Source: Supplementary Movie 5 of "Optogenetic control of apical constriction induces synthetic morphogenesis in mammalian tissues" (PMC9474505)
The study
The authors built OptoShroom3, a light-controlled version of Shroom3, a regulator of contractility at the apical (upper) side of epithelial cells. It is split into two parts designed to bind each other under blue light and separate in the dark. They test what switching it on does in cultured epithelia and organoids.

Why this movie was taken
To try a more complex illumination pattern, with two separate areas of one sheet stimulated at the same time. A confluent monolayer of MDCK (dog kidney epithelial) cells stably expressing OptoShroom3 lies on a thick, soft collagen gel. The single grey panel is a confocal apical slice of iRFP-CAAX, which labels plasma membranes. White rectangles mark the two areas (each 20 × 170 µm) stimulated with 488 nm laser light. Methods give one image every 2 min; the printed clock reads 88 min in the last frame. When the light goes on and off is not stated for this movie. Scale bar 20 µm.

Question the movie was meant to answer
Do cells inside, between or outside the two areas move or change shape over time, and if so when, where and in which direction?

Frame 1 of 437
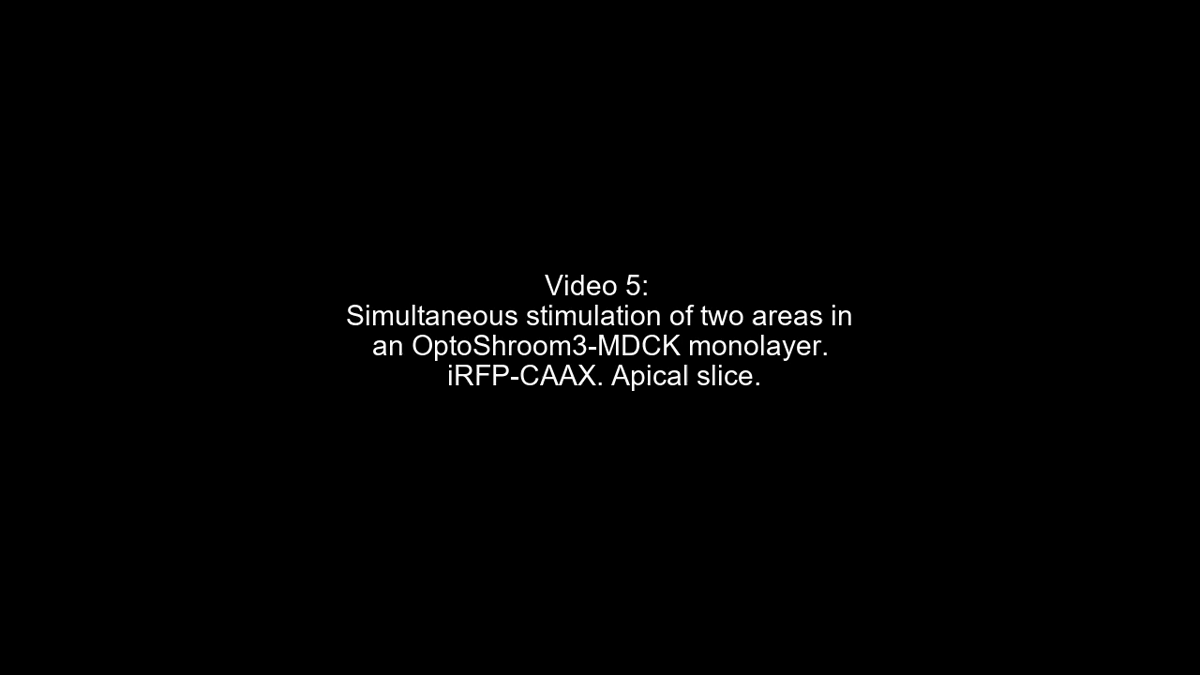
The system is an MDCK epithelium, a single sheet of polarized cells joined near their apical surface by adherens and tight junctions, on a collagen gel soft enough to deform. In such cells, as known from other work, actin and myosin II line the apical junctions and keep them under tension. Shroom3 binds this apical actin through one domain and recruits Rho kinase through another; the kinase activates myosin, and the apical surface tends to shrink. OptoShroom3 divides that job between two parts, so blue light should reunite actin binding with kinase recruitment, and darkness should release them.

Because junctions couple neighbours mechanically, a contracting strip should also pull on cells outside it. Two strips lit together pose a sharper test: cells between them would be pulled from both sides and might stretch, while cells beyond might be drawn inward. The soft gel probably resists such displacement less than glass would. iRFP-CAAX outlines membranes and is read in far-red light, which should leave the switch alone, so apical outlines can report movement and area.

This opening card shows only the title, confirming two stimulated areas and an apical slice. No cells are visible, so the sheet's resting shape and tension remain unknown.

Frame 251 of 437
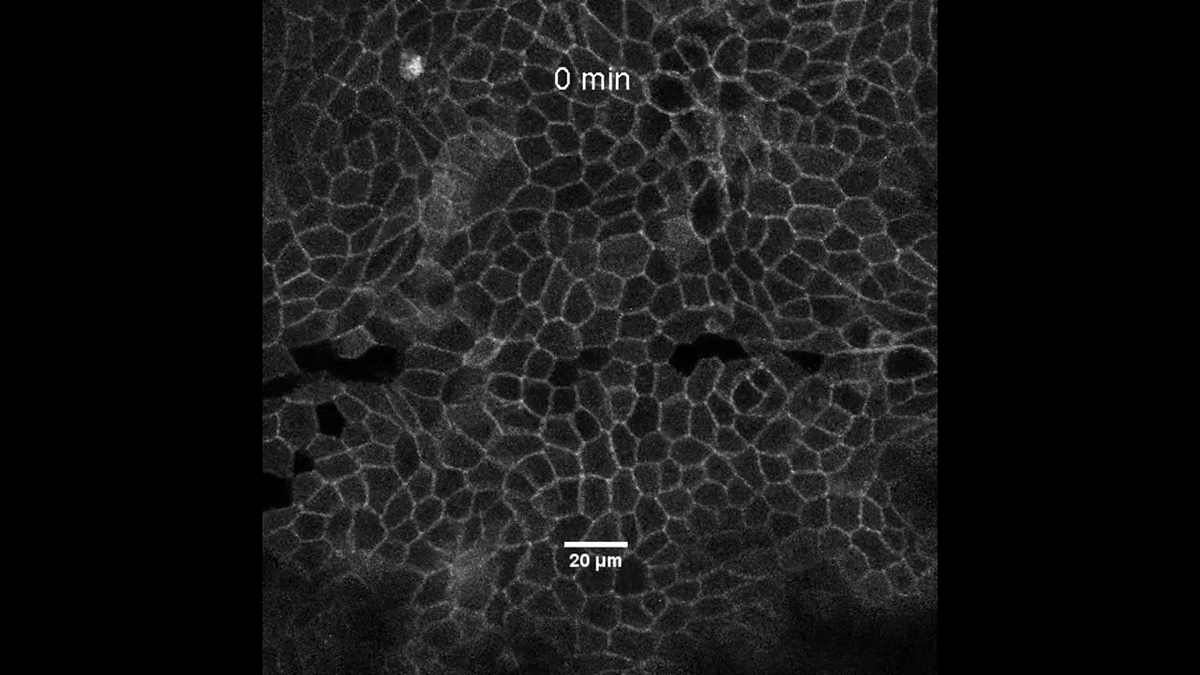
At time zero the epithelium is a nearly continuous sheet of tightly packed polygonal cells, most about 10-15 µm across. iRFP-CAAX outlines their shared borders, many of them fairly straight, as expected for junctions under some tension. Cell size and elongation already vary, and no band of aligned or constricted cells stands out, so later changes must be judged against each cell's own starting shape.

No rectangles are drawn yet, so this probably precedes stimulation. A 20 µm strip would span only one or two cell widths, and its 170 µm length would cross many cells.

Several patches lack signal but have angular, cell-like edges. They are probably cells expressing little or no marker, though gaps or surfaces lying out of the slice are possible. Either way, they can serve as landmarks. The hazy patches and faded lower margin suggest an uneven sheet on the soft gel, so outlines lost there need not mean constriction.

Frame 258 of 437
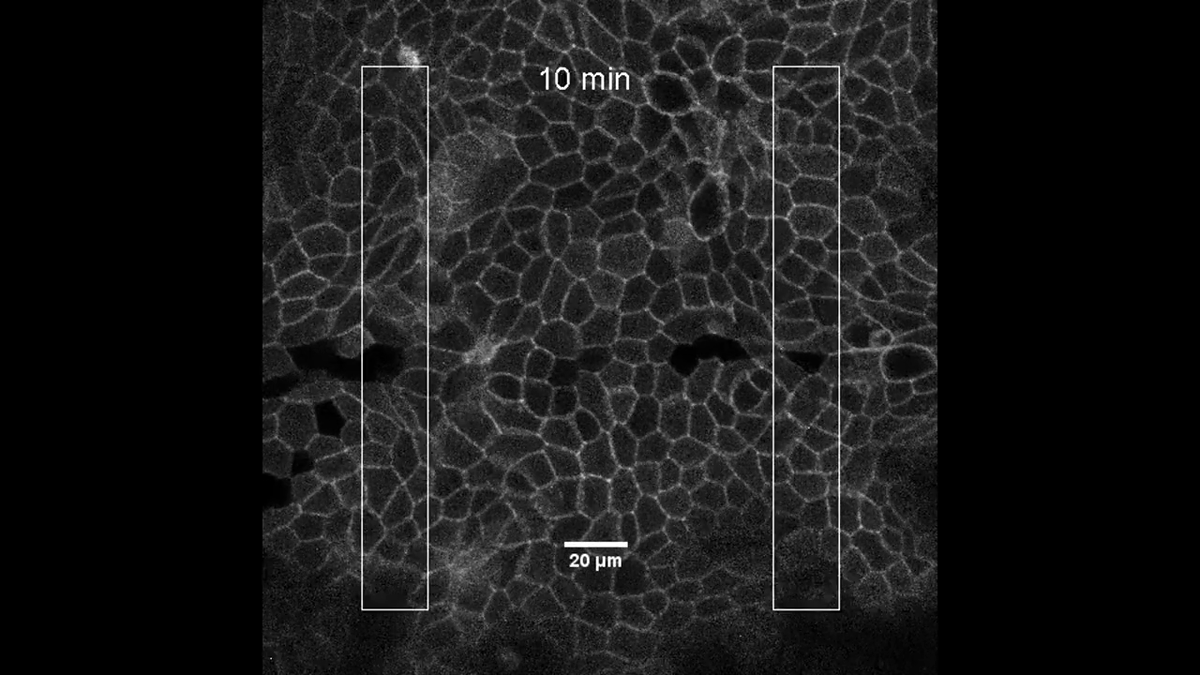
The epithelium holds a mechanical steady state through these ten minutes. Tension along the apical junctions is probably balanced between neighbours, so cells inside, between and outside the future strips keep their positions and neighbours, with only small fluctuations in border shape and no shared direction of movement. This gives a quiet baseline, which makes ongoing migration a weak explanation for any later coordinated shift.

The rectangles first appear at 10 min, probably marking the start of blue light. Their cells are not visibly constricted yet, as expected if OptoShroom3 parts have had little time to pair, recruit Rho kinase and build myosin force. About 110 µm of sheet, roughly eight to ten cells, separates the strips and could be pulled from both sides.

The signal-free patches also keep their outlines, which fits cells lacking marker but doesn't exclude stable gaps. Both strips cross such patches, so contraction or force transmission could be uneven there.

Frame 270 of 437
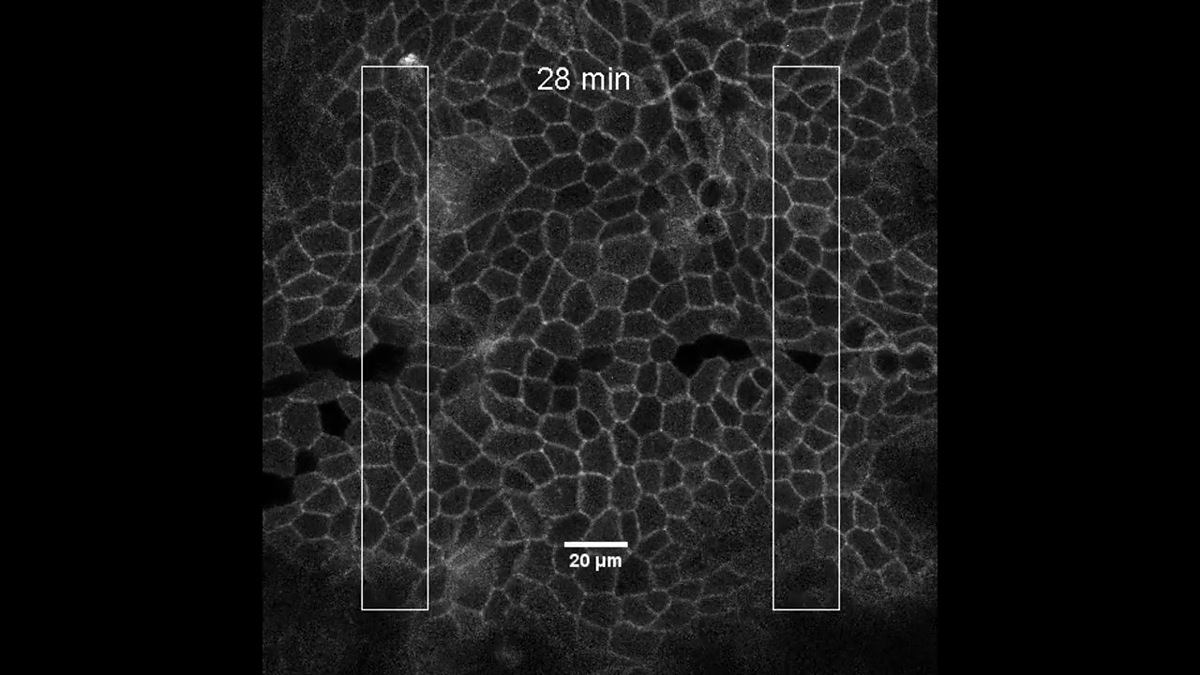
OptoShroom3 probably switches on quickly in both strips. By 12 min, one image after the rectangles appear, apical areas inside have already dropped by about 4% and the sheet moves toward each strip from both sides. By 28 min those cells are about 8-9% smaller, and each strip is roughly 1.5-2 µm narrower. Unlit cells beyond the first strip have moved inward by about 0.8 µm, up to nearly 2 µm beside its signal-free patches, and those beyond the far strip by about 1.7 µm the opposite way. The sheet between is pulled as well, about 0.8 µm toward the first strip and 0.9 µm toward the far one, with a nearly still midline, so its cells stretch by about 2%. Such convergence on two lines cannot be drift. As known from other work, the iLID-SspB pair joins within seconds (PMC10393062), so the slower creep probably reflects myosin build-up and yielding of sheet and gel.

Three rounded mitotic cells also divide, two between the strips and one beyond the far strip, the upper one by 22 min and the others between 24 and 28 min. They lie outside the rectangles on differing axes, so they are probably normal proliferation.

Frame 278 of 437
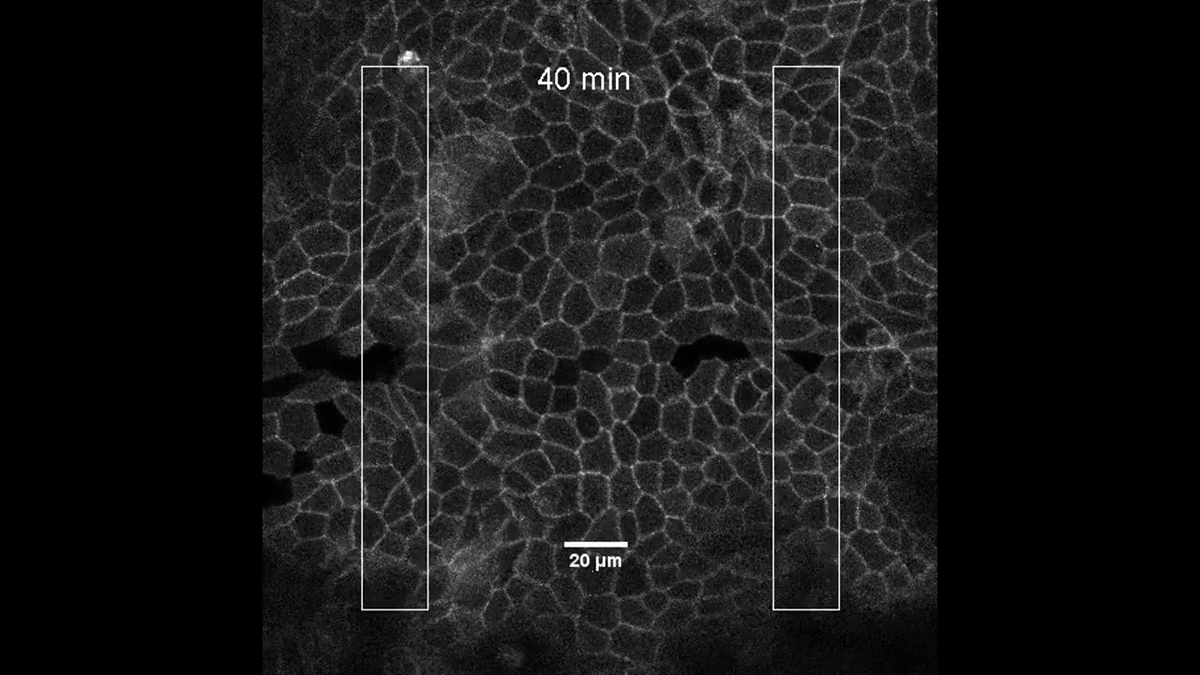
The strips relax here, probably as OptoShroom3 pairs separate, Rho kinase leaves the apical actin and myosin force falls. The rectangles are gone from 30 to 38 min and return at 40. Positions still hold at 30, recoil is clear by 32-34, and by 38-40 cells inside have widened again, recovering about two thirds of their lost apical area. Tissue beyond the first strip returns to its resting place, while tissue beyond the far strip slips back about 0.9 µm, roughly half its shift. Between the strips, cells near the far strip go back by about 0.7 µm and those near the first strip by only about 0.2 µm, so the stretch there falls from about 2.4% to 1.2%. Such opposed movements fit elastic recoil of sheet and soft gel better than migration or drift. Part of the deformation stays, perhaps through slow myosin decay, junction remodelling or yielding of the collagen.

The daughters of the earlier divisions lose their roundness and regain angular borders with neighbours, probably as mitotic cortical tension falls and junctions spread.

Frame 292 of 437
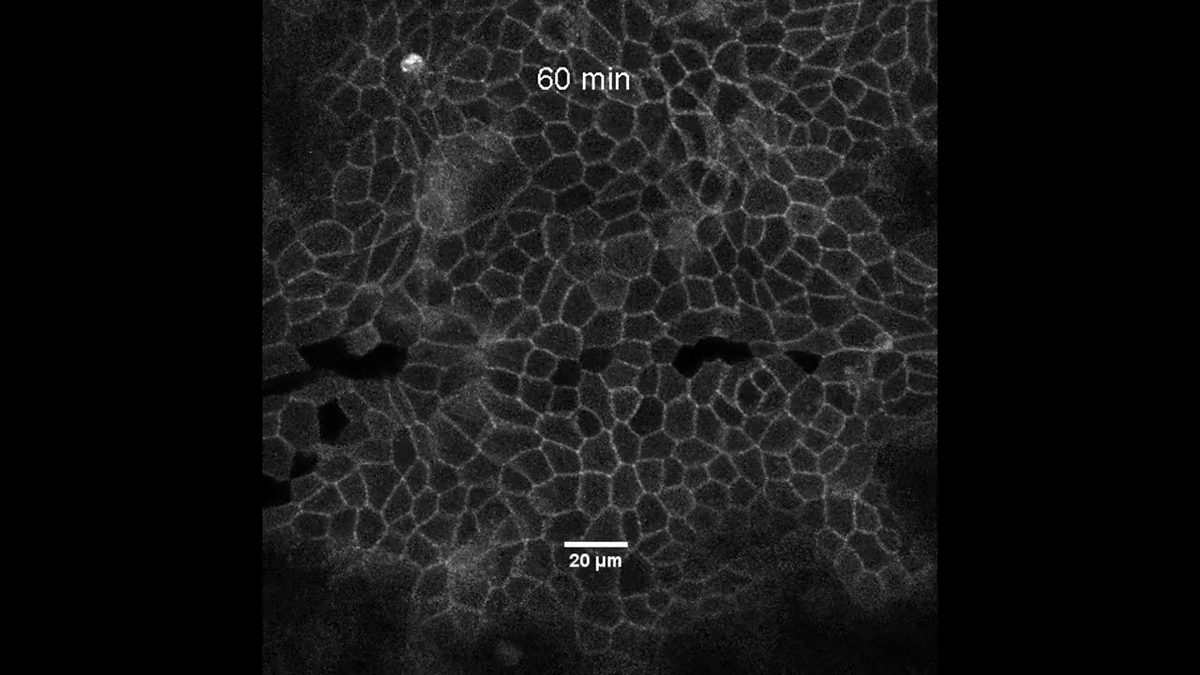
OptoShroom3 probably rebuilds apical tension in both strips, and the sheet again converges on them at once. With the rectangles on from 40 to 58 min, displacement is already under way at 42. Apical areas inside fall to about 90% of rest, slightly below the first pulse. Unlit cells beyond the first strip come in by about 0.8 µm, and those beyond the far strip by 1 µm in the opposite direction. Between the strips, tissue moves outward toward each one, ending about 1 µm from rest on either side, so the sheet between is stretched by roughly 3%; only near the midline do the two pulls cancel. This repeat under renewed light strengthens the link to contractility. At 60 min the rectangles are gone and the strain is still present.

Just outside the far strip, a small ring-shaped profile becomes a compact bright point by 50 min and a small bright ring again by 60, while neighbours stay joined, possibly a cell being extruded. The outer and lower margins dim, perhaps because the soft sheet tilts out of the slice.

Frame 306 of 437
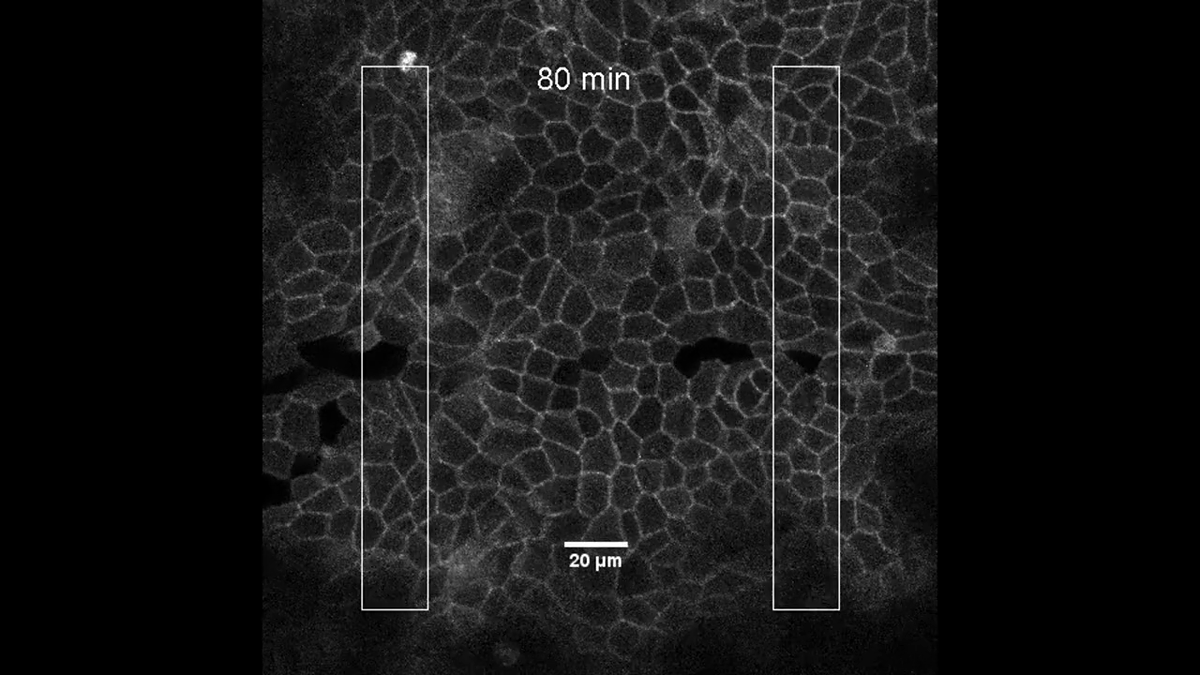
The sheet goes through another release and pull, probably as OptoShroom3 unpairs in the dark and reassembles under light. With the rectangles off after 58 min, recoil is visible by 62 and mostly done by 66. Cells inside regain apical area to about 95-96% of rest, tissue beyond the first strip returns to its resting position, and tissue beyond the far strip slips back by about 0.9 µm, stopping about 1 µm short. The cells between relax too, their stretch falling from about 3.2% to 1.6%. The rectangles return at 70, and by 72 every part reverses: the strips narrow, both outer sides come in and the middle stretches again, reaching nearly the previous strain by 80. The response therefore starts within about one imaging interval, as expected for a fast light-controlled pair, while the rest builds over several minutes.

The suspected extruding cell becomes a broader, granular bright profile from about 66 min, consistent with a rounded body rising, with its neighbours still joined. Outlines on both outer sides continue to fade, through tilt, focus drift or bleaching.

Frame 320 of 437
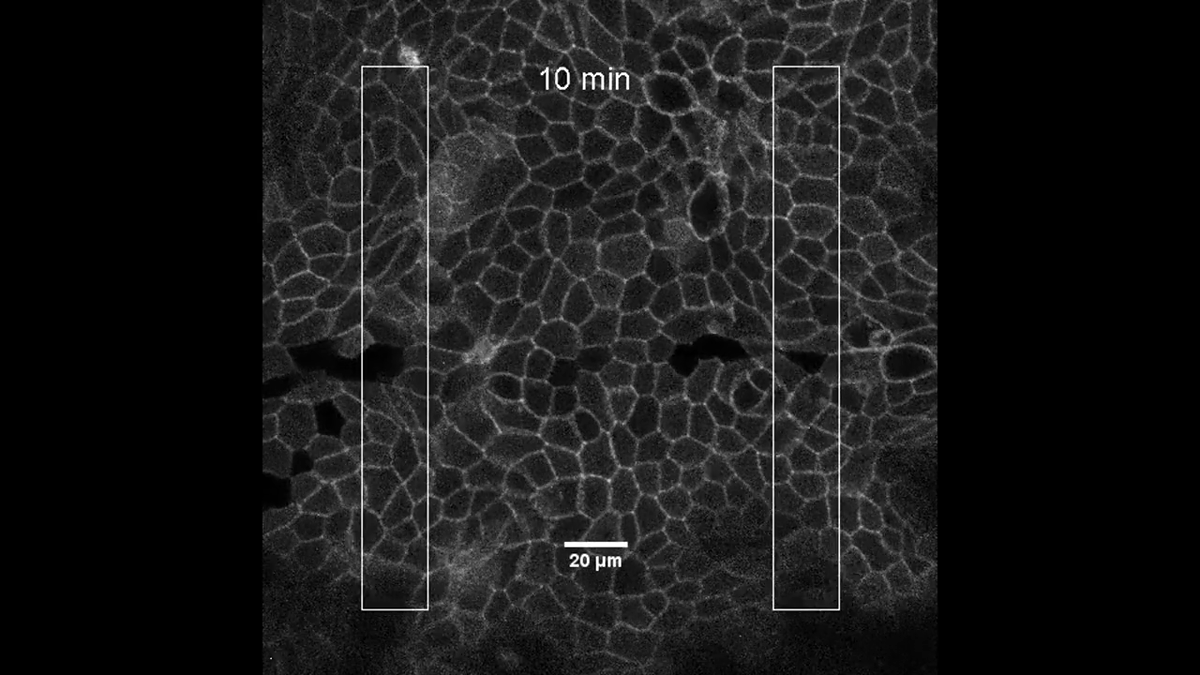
The sheet holds its contracted state through 88 min with light still on, then the clock returns to 0 min. The reappearance of three undivided mitotic cells shows that this is a replay, not relaxation.

The restart puts the strained and resting sheets side by side. At 88 min, cells inside the strips have about 10% less apical area than at rest, and both strips are about 2 µm narrower, as expected if OptoShroom3 shortened apical junctions. The small labelled cell within the first strip's signal-free patch lies about 3 µm further in, while the smaller patch outside shifted only about 1 µm. The sheet between the strips is longer by about 3%: its two sides sit roughly 1.2 µm toward the first strip and 0.8 µm toward the far strip, while the midline has hardly moved. The unlit cells between therefore pay for the strips' contraction by stretching. Tissue beyond the far strip is pulled in most, by about 1.9 µm.

A small bright cell between the strips is replaced later by borders converging on its site, probably an extrusion.

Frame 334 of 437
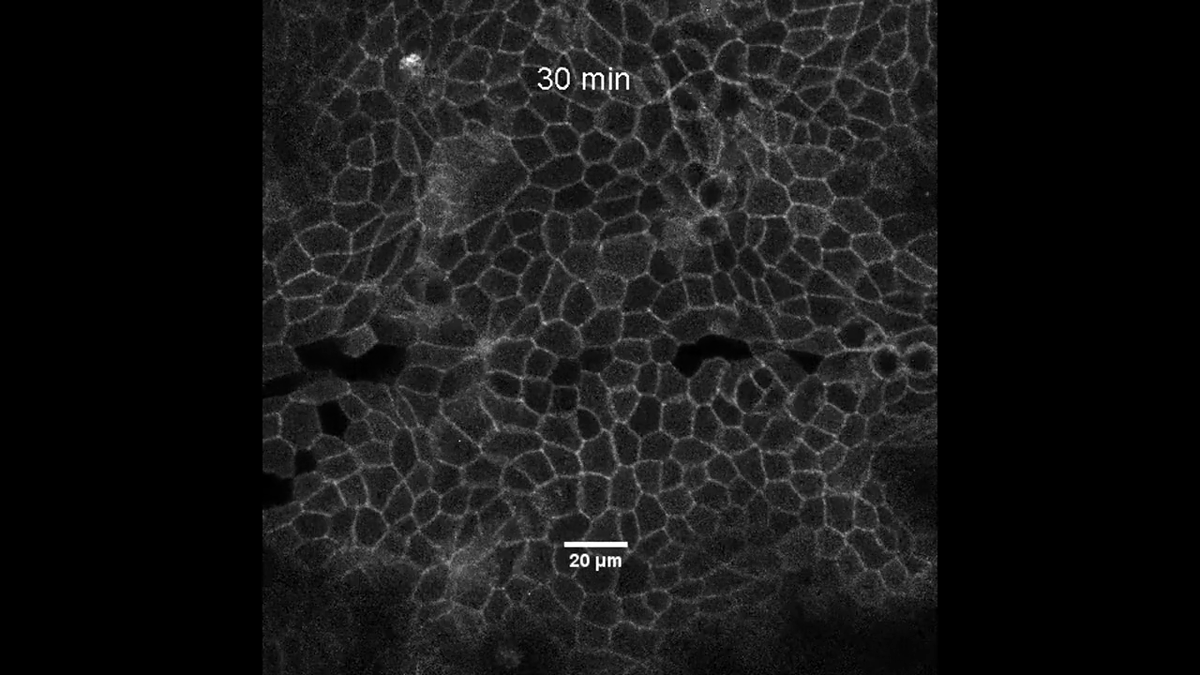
The sheet is being replayed through its first pull, so these 20 minutes are the same cells and same light pulse as before, not independent confirmation. The pull has a fast start and a slow tail: about a third to two fifths of each strip's final narrowing is present at 12 min, and the rest accumulates until about 28-30 min. OptoShroom3 pairs probably form at once, while myosin force and yielding of the sheet and gel take longer. By 30 min, with the rectangles just gone, the first strip is about 1.3 µm narrower and the far strip about 2 µm. Both sides of each strip contribute: outer tissue has come in by about 0.8 and 1.7 µm, and tissue between the strips has moved out toward them by about 0.8 µm each way. Only the midline stays in place, so the cells between are stretched by 2.4%, as the coupling through their junctions predicts.

The three divisions again fall outside the rectangles, on differing axes, so they cannot easily explain this pattern. The suspected extruding cell beside the far strip keeps a small ring outline here while its neighbours remain joined.

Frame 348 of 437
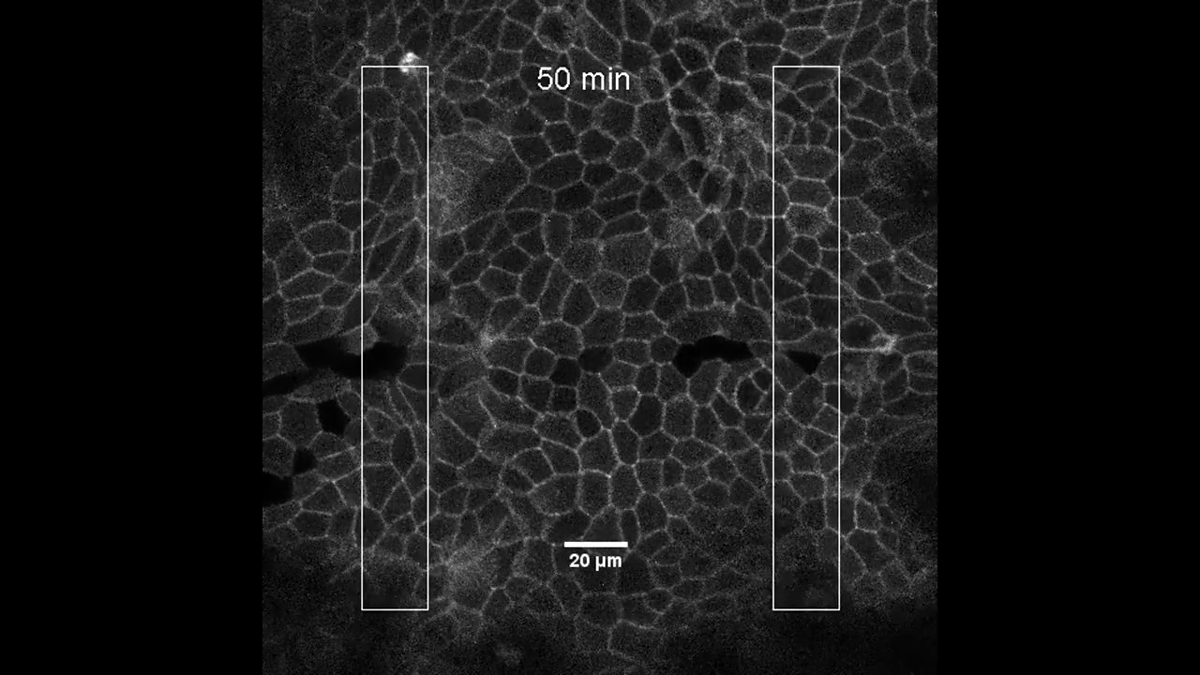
The replay returns the sheet to its release and second pull, so this again re-reads the same cells. With the rectangles absent, OptoShroom3 pairs probably separate and myosin force decays over several minutes. By 36-40 min the first strip's narrowing has relaxed from about 1.3 to 0.5 µm and the far strip's from about 2 to 1 µm, and the small labelled cell in the first strip's signal-free patch has slipped back outward by about 1 µm. The rectangles return at 40 min, and by 42 the direction has already reversed: both strips narrow by about 0.5 µm, outer tissue comes in by about 0.3 µm on each side, and the cells between stretch again. The pull then continues more slowly to 50 min, when the small labelled cell is over 1 µm further in than at 40.

The far strip's triangular signal-free patch narrows by only about 0.5 µm between 40 and 50 min, but its area shrinks and expands with the light, which fits an unlabelled cell held in the strip.

Beyond the far strip, the suspected extruding cell is still a small ring at 42 min and a compact bright point by 50.

